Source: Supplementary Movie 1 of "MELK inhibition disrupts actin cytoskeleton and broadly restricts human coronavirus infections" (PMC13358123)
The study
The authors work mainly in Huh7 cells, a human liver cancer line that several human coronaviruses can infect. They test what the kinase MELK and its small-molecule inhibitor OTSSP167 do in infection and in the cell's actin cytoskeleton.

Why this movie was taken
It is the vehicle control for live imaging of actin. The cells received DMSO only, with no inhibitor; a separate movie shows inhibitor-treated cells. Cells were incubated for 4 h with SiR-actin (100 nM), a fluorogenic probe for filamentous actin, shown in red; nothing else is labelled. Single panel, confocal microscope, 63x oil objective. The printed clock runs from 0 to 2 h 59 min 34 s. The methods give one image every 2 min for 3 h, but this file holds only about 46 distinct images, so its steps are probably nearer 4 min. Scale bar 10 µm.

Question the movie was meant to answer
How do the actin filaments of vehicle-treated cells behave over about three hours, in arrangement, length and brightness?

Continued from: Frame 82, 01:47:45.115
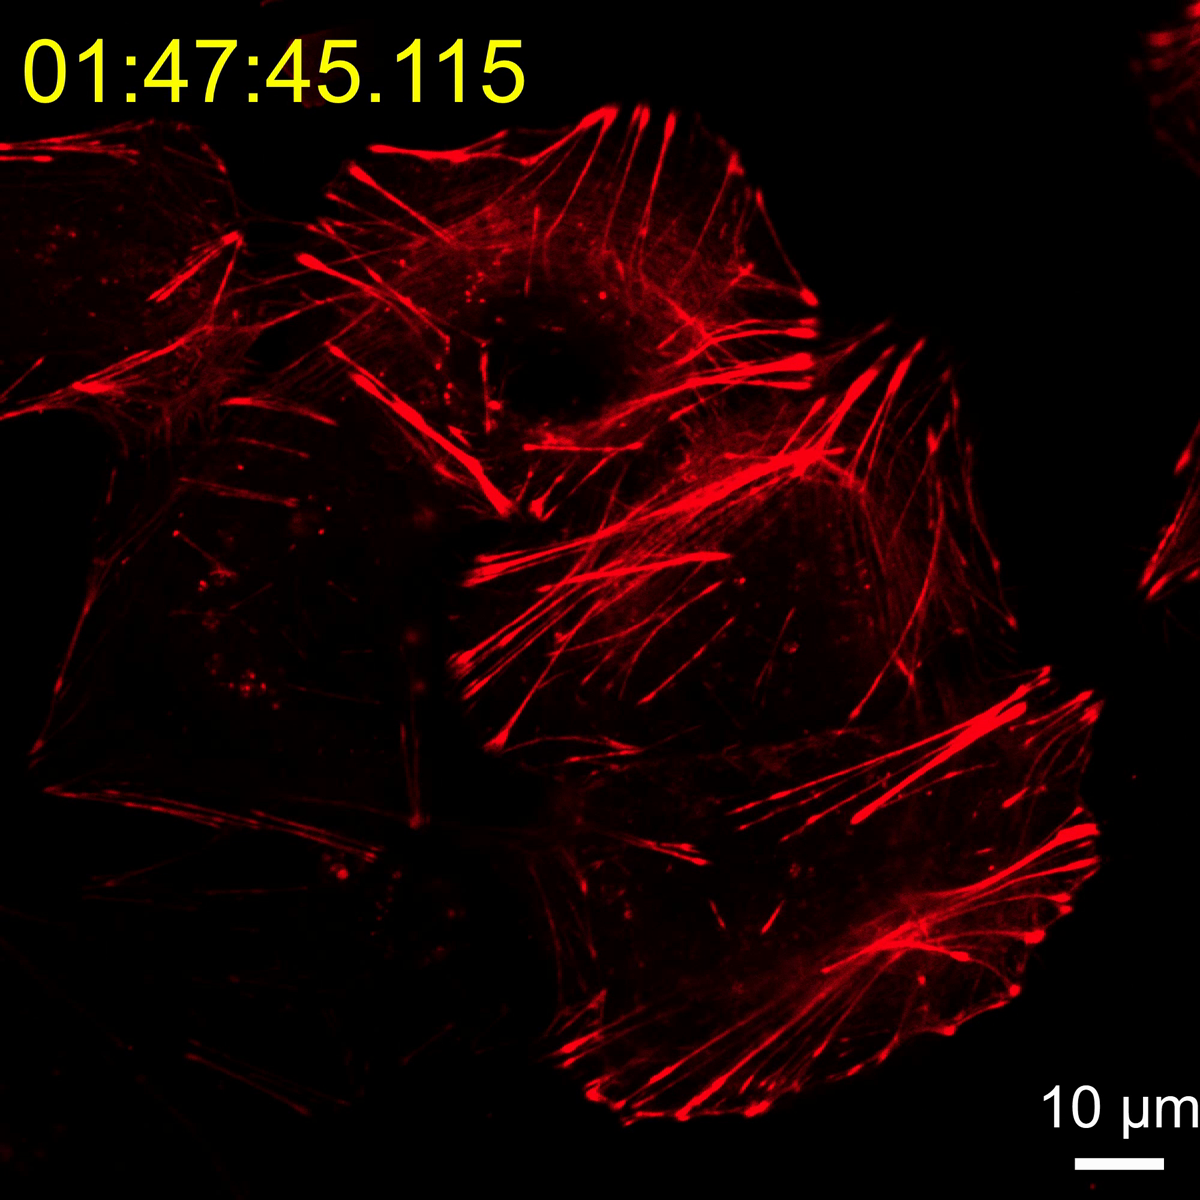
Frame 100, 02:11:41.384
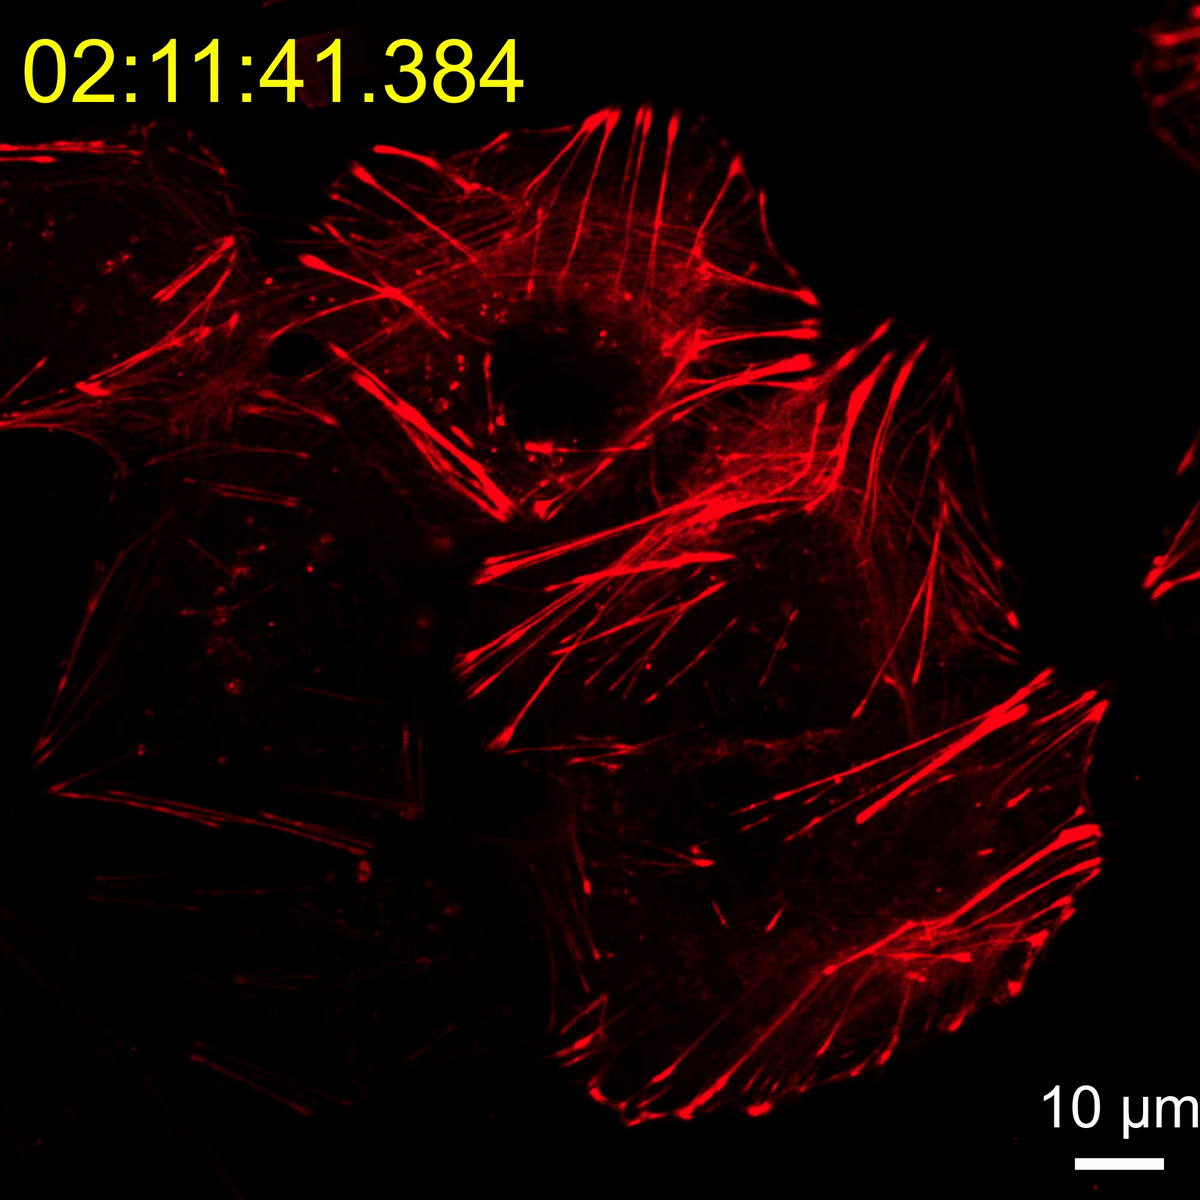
The middle cell is now loosening part of the cable it had been building, so even its strongest bundle is reversible. Near the upper corner, the straight cable frays and bends from about 2 h, while a fine mesh fills the space toward the uppermost cell. By 2 h 12 min the cable curves into the corner's anchored bundles, and the bent bundle around the probable nucleus has faded into faint strands. Probably some crosslinks or anchorage gave way, redirecting tension; filament growth or a new protrusion could also supply the mesh.

The uppermost cell organises its fine network into arcs crossing the inward fibres from its top edge, resembling the transverse-arc and dorsal-fibre arrangement known from migrating cells (PMC4714978). Its top cable separates at the earlier kink, while its right-corner bundle joins shorter fibres into one long bundle reaching the lower corner.

The lowest cell's knot also relaxes: the right-margin bundles persist, but many lower-margin fibres become fainter or shorter and no longer reach it. Its two short rods remain, the right one now shortening too. The control cells thus alternate bundling with unbundling while keeping many long, anchored fibres.

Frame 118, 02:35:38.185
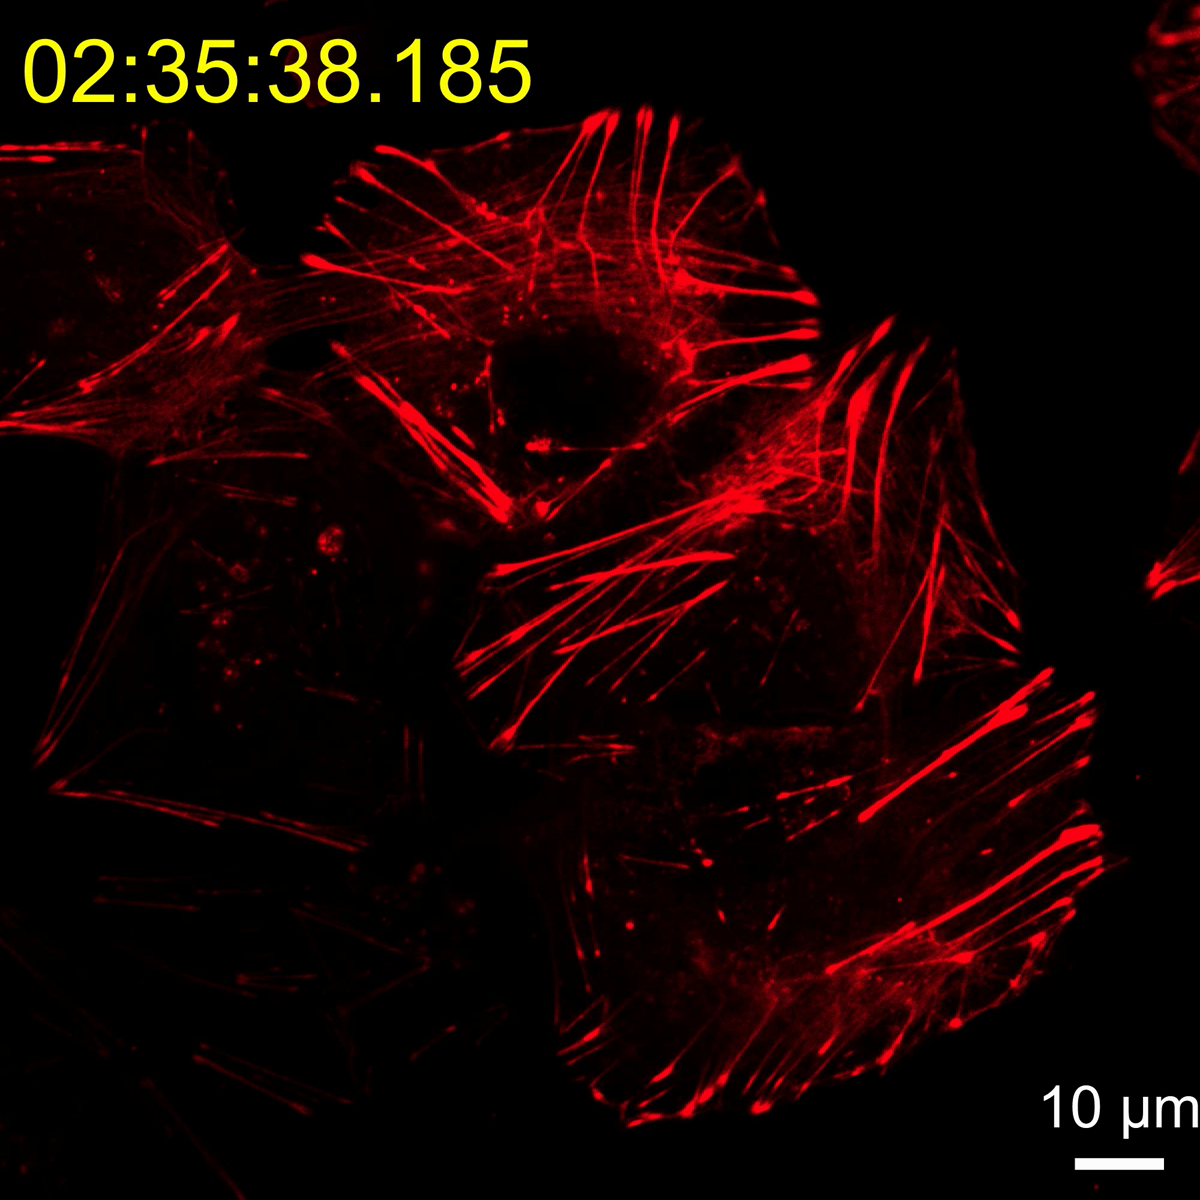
The uppermost cell is now coupling its two fibre systems. By about 2 h 24 min, an inward fibre from the top edge kinks where it meets the transverse arcs, and at 2 h 36 min neighbouring fibres also bend or end at that network. This suggests crosslinked arcs pulling sideways on fibres anchored at the edge, although slackening could also bend them. The cable along its free right side breaks down, while a straighter fibre from the lower right corner runs to an inner node. Its long bundle toward the lower corner also thins in the middle.

The middle cell draws its mesh into a denser, narrower band over the former cable, so the loosening was followed by renewed compaction, probably myosin-driven.

The lowest cell resolves its former knot into straighter, nearly parallel right-margin bundles and loses the thin edge cable above them. Long fibres along its upper border shorten to fragments. Its two central rods, 5 µm long at the start, are now being lost: the left is almost a punctum and the right about 3 µm.

In the large left cell, a round, speckled body about 3 µm across brightens between 2 h 16 min and 2 h 28 min, perhaps a vesicle or collected probe, or a body entering focus. The control cells thus remodel locally, still without general filament loss.

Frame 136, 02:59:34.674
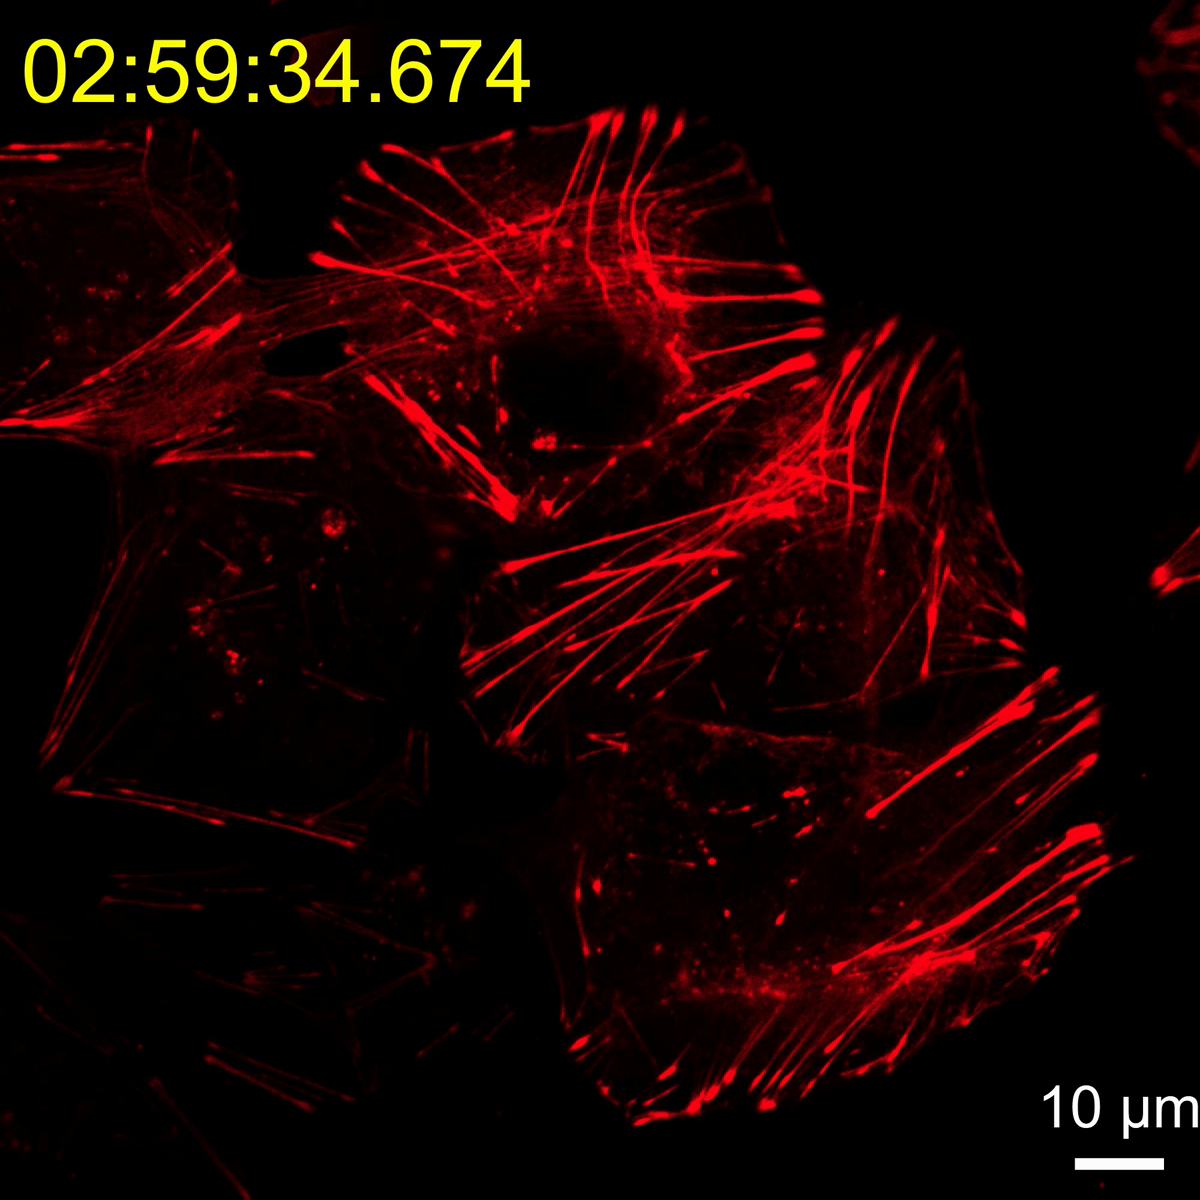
The uppermost cell is now joining its separate fibre systems into one bent bundle. Fibres from its top edge lean toward the inner end of a right-edge fibre, and by about 2 h 48 min they form a continuous elbow, which thickens. Probably the crosslinked arcs pull the fibres together until they fuse, which fits sideways pulling better than slackening; in other migrating cells, contractile arcs are linked to anchored fibres and fuse with one another (PMC4714978). On the left, some arcs sharpen into straighter bundles.

The middle cell partly loosens its compact band again into crossing strands and mesh, and the fibre fan on its right loses its sharp apex. Its lower-left anchored fibres persist.

The lowest cell gathers filaments into a band behind its free margin, meeting the right-margin bundles at a bright node. The faint actin line along its border with the middle cell draws into a thin, straighter cable. Its upper fragments shrink toward puncta, and the right central rod follows the left, shortening from about 3 to 2 µm, so even these long-lived rods are not permanent.

Over three hours, these vehicle-treated cells repeatedly bundle, join and dismantle filaments, yet keep long, bright, anchored fibres. SiR-actin may have favoured that persistence.

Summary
These Huh7 cells hold their shape with anchored actin bundles that they continually rebuild, probably through filament turnover, crosslinking and myosin contraction; SiR-actin shows only the filaments. At the start, the uppermost cell relied on thick edge cables, while the middle cell had many rods and puncta. By 36 min the middle cell had built a long cable, which thickened until about 1 h 24 min, frayed by 2 h 12 min, compacted by 2 h 36 min and partly loosened again by the end. The uppermost cell lost its top and right edge cables from about 1 h onward but kept a thick bundle facing the large left cell. It gained a network of inward fibres crossed by arcs by 2 h 12 min, and some of these fibres joined into a bent bundle from about 2 h 48 min. The lowest cell drew fibres into a knot by 1 h 48 min while its lower left corner slid about 4 µm inward, relaxed the knot by 2 h 12 min, and then regrouped filaments behind its free margin. All three kept many long fibres with bright tips, probably at focal adhesions.

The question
This movie answers the question partly. Vehicle-treated cells keep long, continuous filament bundles for three hours but keep changing their arrangement: compare 0 min with 36 min, 1 h 24 min, 2 h 12 min and 2 h 59 min. Individual fibres lengthen, shorten, join or break, with no general collapse into fragments; two isolated 5 µm rods in the lowest cell shorten over more than an hour to about 1 and 2 µm. Mean signal in the field rises by roughly a quarter in the first 45 min, then stays nearly level. It rises most in the middle cell, changes little in the uppermost, and ends about a fifth below its early peak in the lowest. These are displayed values, the brightest bundles are saturated, and continued probe uptake or the early focus settling could add to the rise, so total filament content remains unknown. SiR-actin may have added stability. This is one field of a few cells, and it cannot show what MELK inhibition does.

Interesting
1. The uppermost cell replaces edge cables with inward fibres coupled to arcs (1 h 24 min to 2 h 59 min). This could mark a switch toward spreading. I am confident of the rearrangement, less so of its cause. Imaging paxillin and myosin light chain with LifeAct, with and without blebbistatin, would test it.

2. The gap between the uppermost cell and its left neighbours shrinks from about 150 µm² to 17 µm² by 2 h, then reopens to about 33 µm² by the end, mainly by lengthening. It closes fastest between about 1 h 28 min and 1 h 48 min, as its actin rim breaks up, which argues against a purely purse-string closure. I am confident of the areas, moderately of the cause. A membrane marker with Rac or ROCK inhibition could separate crawling from contraction.

3. Bright puncta cluster in the large left cell from about 1 h and near the uppermost cell's probable nucleus by about 1 h 48 min; a speckled body about 3 µm across brightens in the left cell after 2 h 16 min. They could be actin-coated vesicles or probe collected in lysosomes. I am fairly sure they cluster, unsure what they are. LysoTracker co-imaging and phalloidin staining of cells never given SiR-actin would help decide.

